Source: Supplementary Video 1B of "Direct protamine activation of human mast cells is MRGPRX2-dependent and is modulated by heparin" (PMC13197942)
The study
The authors ask whether protamine, a polybasic drug used in cardiac surgery to reverse the anticoagulant heparin, acts directly on mast cells, whether the receptor MRGPRX2 is involved, and whether heparin alters any such effect. Most tests use a human mast cell line (LAD2); rat peritoneal mast cells, which express the rat homologue of the receptor, are also used.

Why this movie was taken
It is one of three live recordings of mast cells washed from the peritoneum of male Sprague-Dawley rats and purified on Percoll (>95% purity). Here the stimulus is protamine (15 µg/mL) with heparin (1.5 USP units/mL), which the authors call a 1:1 ratio; the companion movies show protamine alone and protamine with more heparin. Single greyscale panel, Leica SP5 microscope; no fluorescent marker is mentioned. One image every 2 s for up to 60 s after stimulus addition; the printed clock runs from 0 s to 52 s in the last usable frame. Scale bar 20 µm.

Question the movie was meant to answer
Do mast cells release their granules when exposed to protamine and heparin at this ratio, and if so, how many cells and when?

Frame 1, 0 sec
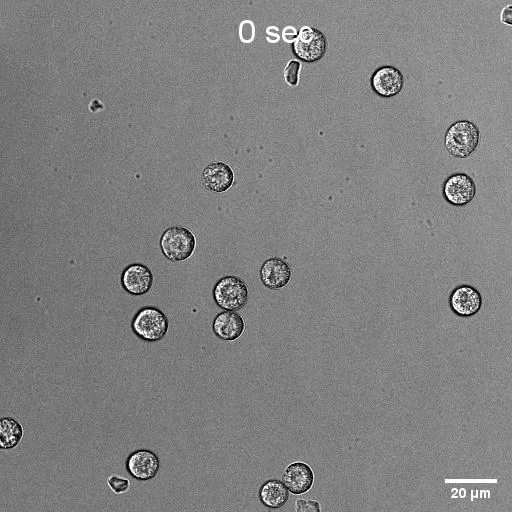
These are rat peritoneal mast cells, round secretory cells about 12-14 µm across, packed with granules in which histamine and proteases are held on a matrix of heparin proteoglycan. In other work, rat peritoneal mast cells carry mRNA for the MrgB3 receptor, a candidate target of basic secretagogues (PMC6447718); receptor signalling with a rise in calcium then makes granules fuse with the plasma membrane and with each other within seconds. The opened granules exchange their amines for sodium, swell and are partly expelled, so a secreting cell turns rough-edged and loosely grained.

Protamine is arginine-rich and could act as such a ligand. Heparin, a polyanion, should bind it and mask its charge; the movie tests whether enough active protamine remains at this ratio to trigger secretion, or whether the complexes themselves do so.

At clock 0 the cells look unstimulated. All sixteen or so, one cut by the field edge, have smooth outlines and granule-filled cytoplasm, with no halo of shed granules; the edge cell is already coarser-grained than the rest. A darker central area in some, clearest in one large, slightly oval cell, is probably the nucleus seen through the granules. Differences in rim contrast probably reflect focal height, not activation. The few small, angular bodies are probably contaminating erythrocytes, and should not be counted as responders.

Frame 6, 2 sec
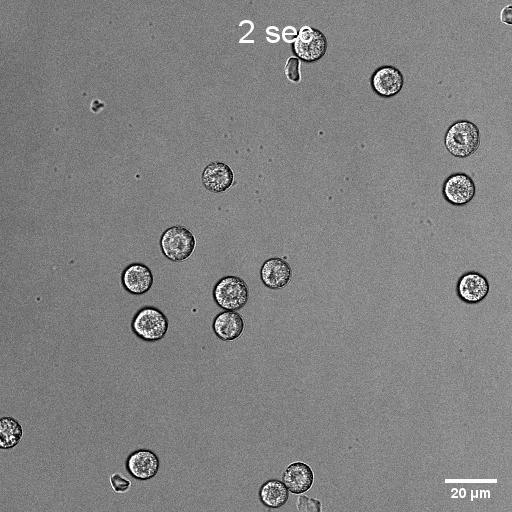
No mast cell has begun visible secretion two seconds into the recording: all sixteen keep smooth outlines and tightly packed granules, with no shed material around them. This does not yet show that heparin has neutralised protamine. Ligand still has to reach the cells, and receptor signalling, calcium release and the first fusions could be under way without altering the cell's outline; single early fusions would be hard to see here.

The one clear change is that the lowest mast cell of the right-hand group has moved about 6 µm toward the cells above it, intact and still round. At roughly 3 µm/s this is far too fast for mast cell crawling, so it is probably a loosely attached cell carried by fluid, perhaps stirred by the addition. The small angular bodies also shift a little, while most mast cells hold their places, probably because they adhere better. Slightly darker rims on some cells fit a small focus change.

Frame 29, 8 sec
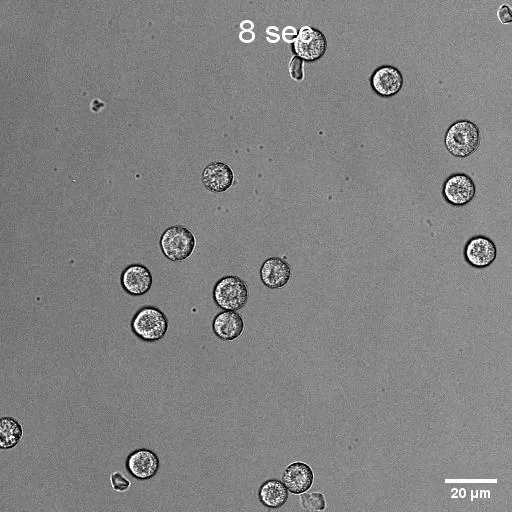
None of the sixteen mast cells visibly secretes by 8 s: each keeps its smooth outline, size and compact granules, and no halo of shed granule matrix appears. In other work, rat peritoneal mast cells given strong polybasic ligands often start degranulating within several seconds to tens of seconds, so this silence is only beginning to be informative. Heparin may have bound enough protamine to keep it from the receptor, but a delayed response or slow ligand arrival would look the same. Receptor binding and calcium signalling are not visible without a reporter.

The loose mast cell in the right-hand group travels another 14 µm or so, slowing slightly from about 2.5 to 2 µm/s, and remains intact. Its granule pattern also shifts, so it is probably rolling. The small contaminating bodies drift too while neighbouring mast cells stay put, which supports passive transport of weakly attached cells rather than chemotaxis.

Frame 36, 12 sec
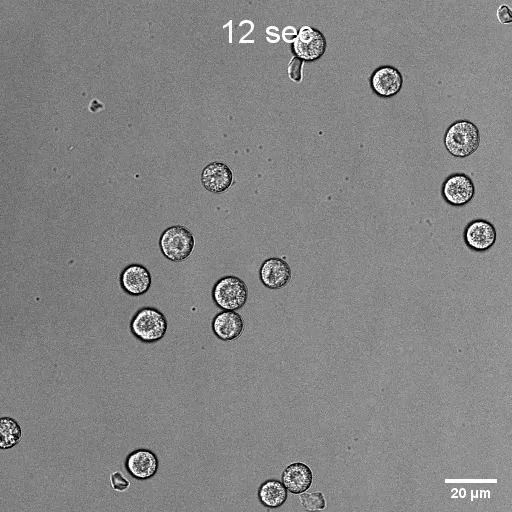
The mast cells remain unsecreted at 12 s: all sixteen keep smooth rims, unchanged diameters and tightly packed granules, with no swollen or expelled granule matrix around any of them. Because secretion in these cells normally spreads from granule to granule once it starts, even one strong responder should have become visibly rough-edged, so there has been no extensive degranulation so far. That fits heparin masking enough of protamine's positive charge to keep receptor activation below the threshold for secretion. It does not prove it, since a longer lag, or a few isolated fusions too small to see here, would look the same, and only the protamine-alone recording can show how fast these cells respond.

The loose mast cell covers only about 6 µm in these 4 s, slowing to roughly 1.5 µm/s while staying round and intact. This steady deceleration supports fluid motion dying away after the addition, though growing attachment to the surface could contribute.

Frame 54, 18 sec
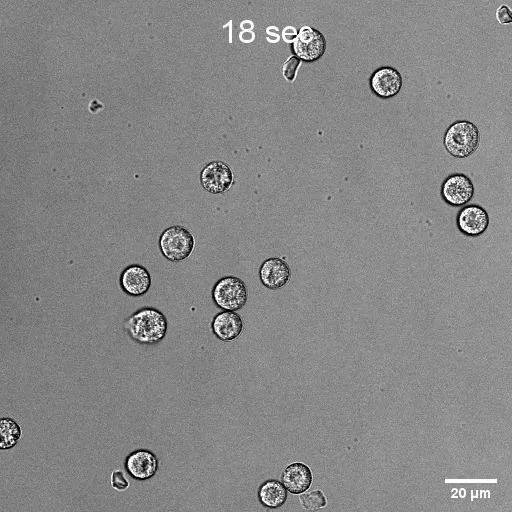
The first mast cells start to secrete abruptly between 16 and 18 s. In the left-hand group of three, the lowest cell is unchanged at 16 s, then loses its smooth rim on the side facing away from the central pair. By 18 s a frayed, pale fringe, probably swollen granule matrix, protrudes there and the cytoplasm has turned coarse. In the same 2 s the lone cell above this group turns strongly patchy and widens slightly, and the isolated cell below the group develops dark patches along one side. Both keep their rims and shed nothing yet. Such coarsening would fit granules opening or fusing and their heparin matrix swelling as cations exchange, so these two are probably partial responders.

The earlier idea that heparin was holding activation below threshold therefore does not apply to every cell. Free protamine or protamine–heparin complexes may be activating the most sensitive ones, though damage or spontaneous release cannot be excluded. The other thirteen show no clear change.

The loose cell drifts about 6 µm more, slowing to roughly 1 µm/s, and reaches its neighbour still intact.

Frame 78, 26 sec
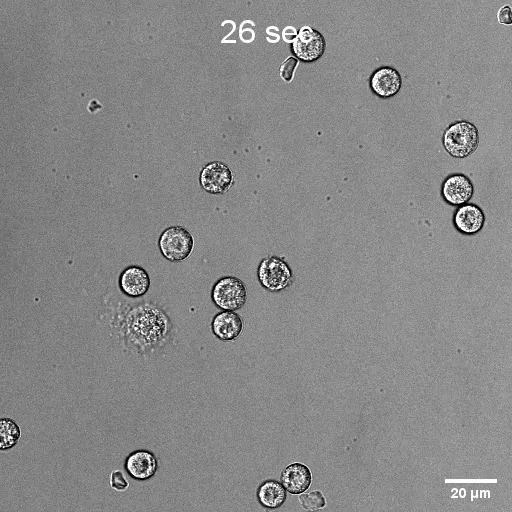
The first responder goes from local to whole-cell degranulation in about 2 s. Its fringe, confined to one side at 18 s, surrounds the cell by 20 s as the sharp rim disappears. Such speed fits compound exocytosis, with granules fusing to each other as well as to the plasma membrane. Swollen granule remnants then spread more slowly, reaching roughly 10 µm beyond the cell by 26 s, farthest on the side that opened first, where slow flow may help carry them. A grainy body remains, so the cell has not simply dissolved, though lysis is not ruled out.

A second overt responder, beside the central pair, coarsens faintly by 22 s and fully by 24 s, widens and bulges at its outer edge, but has no halo yet. The large oval cell on the right changes more mildly: between 18 and 20 s dark patches appear among its granules and a small knob at its rim, probably limited granule opening. The lone upper cell and the isolated lower cell stay patchy without shedding. The lower cell of the central pair and the upper cell of the bottom pair coarsen slightly near 22 s, too little to call.

Staggered onsets and graded extents suggest differing thresholds. The mast cell only about 5 µm from the first responder stays smooth, so released mediators are not visibly triggering it.

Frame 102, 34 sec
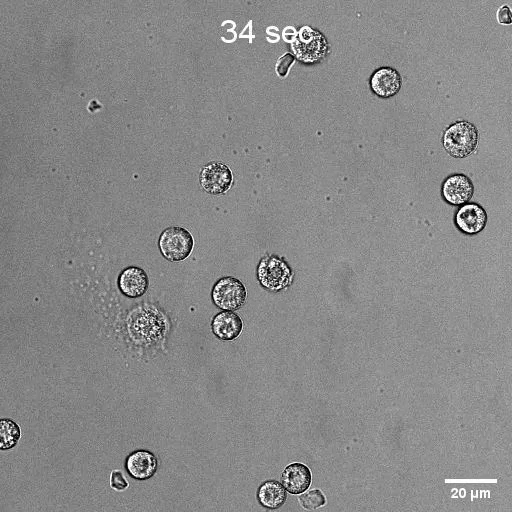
A third mast cell secretes overtly: the topmost one, intact at 26 s, coarsens and loses its even rim around 28–30 s. By 34 s it is about 15 µm wide, up from 13 µm, with a ragged outer edge. This probably reflects granule fusion, which adds membrane, and swelling of the opened granules' heparin matrix. The second responder advances slowly, with small knobs and frayed material around its rim but no detached cloud even 10 s after onset. Secretion therefore differs between cells in extent or pace as well as lag, perhaps through different receptor levels or calcium responses.

The milder group supports this. The large oval cell and the lone upper cell stay patchy, and by 34 s small knobs dot their rims, as if a few granules had opened at the surface; the isolated lower cell keeps its dark patches. The loose cell turns patchy from about 30 s, but it may be rolling to show another face.

The first responder's body changes little, so its main burst seems over. Its granule remnants stream one way, reaching nearly 30 µm beyond it, too far and too directional for diffusion, so fluid is carrying them. They pass the smooth neighbour without visibly activating it.

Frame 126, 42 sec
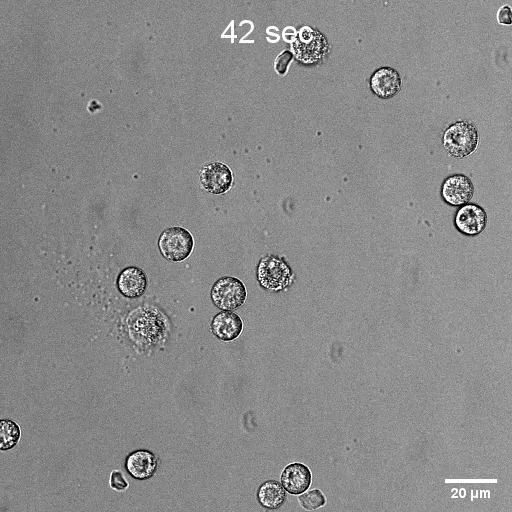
Recruitment of new overt secretors appears to pause: no other mast cell loses its outline as the three responders did between 34 and 42 s. The topmost cell's rim breaks up further, but it stays about 15 µm wide and sheds no cloud, while the second responder keeps its knobs and frayed edge almost unchanged. Granules in both have probably opened while much of their heparin matrix stays trapped at the cell or in surface pockets. Histamine can leave by cation exchange without the matrix being expelled, so the missing cloud does not mean little was released.

The same reasoning applies to the partial responders. The large oval cell's rim grows more uneven, the lone upper cell carries knobs at its edge, and the isolated lower cell's rim breaks up on its patchy side, with faint material just outside. All stay close to their earlier size, which fits limited secretion from a few granules, though the slow focus change makes rims harder to read.

The first responder retains its grainy body and pale halo, with no second burst. Its remnants thin out and drift a few micrometres farther, and their switch from pale to dark probably reflects height relative to focus, not dissolution. The cells that remain smooth fit partial neutralisation of protamine by heparin, but could still be late.

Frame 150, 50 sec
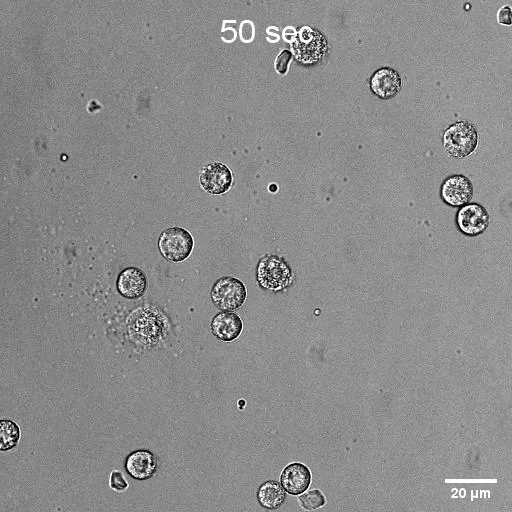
Overt secretion stays confined to the same three mast cells: no new cell loses its outline between 42 and 50 s, about 20 s after the third onset near 28–30 s. The responders have probably passed their main burst, as the first keeps its grainy body and pale halo while the second and topmost cells stay ragged without shedding a cloud. The large oval, lone upper and isolated lower cells keep their patchy granules and their knobbed or broken rims without progressing to a halo. Their changes have lasted about 30 s, so they are not a passing flicker. Three overt and three probable partial responders suggest a graded response, as partial neutralisation of protamine would predict. A slower wave beyond the recording remains possible, and without the protamine-alone movie the effect of heparin cannot be measured.

The small round bodies sharpening far from the responders are not newly released granules: they were already present as blurred shadows and are probably particles settling into focus. The loose mast cell moves under 1 µm, its interior pattern shifting until about 46 s, so it has nearly come to rest beside its neighbour. Large dark patches now fill it, but because it has been turning they cannot be read as secretion.

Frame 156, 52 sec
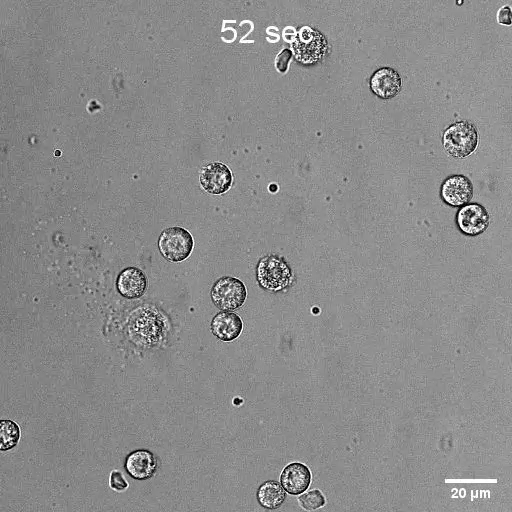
No further mast cell starts secreting in these last 2 s. The first responder keeps its grainy body and pale halo, the second and topmost responders stay ragged without a cloud, and the large oval, lone upper and isolated lower cells keep their patchy granules and uneven rims.

The recording therefore ends with three overt responders of sixteen, starting between about 16 and 30 s, and three more that probably secreted partially, starting between 16 and 20 s. The remaining ten, including the now-stationary loose cell, show slight or ambiguous change at most. Protamine with heparin at this ratio is followed by full secretion in a minority of cells, probably those most sensitive to residual free protamine or to complexes, with weaker responses in some others. How much heparin suppresses the response, and whether the MRGPRX2 homologue carries it, needs the companion movies and receptor tests.

The small bodies show what moved the granule remnants: blurred ones travel about 12 µm, sharp ones 4 µm or less, in the remnants' direction. Fluid probably flows faster above the surface, so the plume's length measures flow, not the force of release.

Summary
Rat peritoneal mast cells store histamine and proteases on a heparin matrix inside densely packed granules. In other work, polybasic ligands acting through the MRGPRX2 homologue trigger calcium-dependent granule fusion. Added heparin should bind protamine and lower the amount free to act.

All sixteen cells kept their outlines and starting granule pattern through 12 s. The first responder, lowest of the left-hand group, opened on one side between 16 and 18 s, lost its rim all round by 20 s, and by 26 s sat in a halo of probable granule matrix. A second, beside the central pair, coarsened at 22–24 s and became knobbly. The topmost cell followed at 28–30 s, widening from about 13 to 15 µm and turning ragged. Neither of these shed a detached cloud. Three more cells changed lastingly but less: the lone upper cell and the isolated lower cell turned patchy at 16–18 s, the large oval cell at 18–20 s, and small knobs or rim breaks appeared on them later. They probably opened only some granules. No new cell opened overtly from 34 to 52 s, while slow flow carried the first cell's remnants away.

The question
Yes, some mast cells appear to release their granules at this ratio: three overt responders of sixteen (about 19%), with onsets at 16–18, 22–24 and 28–30 s, or six (about 38%) if the three probable partial responders count. A few others, including the rolling loose cell, changed too ambiguously to score. The frames at 0 and 8 s show the intact baseline, 26 s the first halo and second onset, and 42 and 52 s the overt and partial responders among smoother cells.

In the companion movies, with protamine alone nearly every cell in view turned patchy or ragged, starting near 14–16 s and many with halos; with more heparin none clearly coarsened or shed granules through 34 s. This fits heparin reducing the number and extent of responses, from one field each. Release is inferred from shape, and only the first cell here sheds a visible cloud. The movies cannot show whether MRGPRX2's homologue carried the response or whether later cells would join. Those need replicate fields, a vehicle control and receptor tests.

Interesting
1. Responders are graded: one shed a wide halo, two stayed ragged without a cloud for 20 s or more, and three turned patchy with their outlines largely kept. Yet the first onset, at 16–18 s, is close to that with protamine alone, so heparin may limit how many cells respond and how far more than how soon. The gradation is clear, its cause a guess. Calcium imaging with a membrane dye such as FM1-43, plus single-cell receptor staining, could test this.

2. The first responder opened on one side before the whole cell followed in about 2 s. This may mark a local start that spread from granule to granule, though uneven ligand delivery is possible. Confidence is moderate, from one cell. Faster calcium and fusion imaging under controlled flow would help, with a viability dye to exclude lysis.

3. A neighbour about 5 µm away stayed smooth as remnants drifted past, so released mediators did not visibly recruit it. Granule heparin might even mask protamine locally, which is speculative. Single-cell stimulation, with heparinase or added granule remnants, could test this.

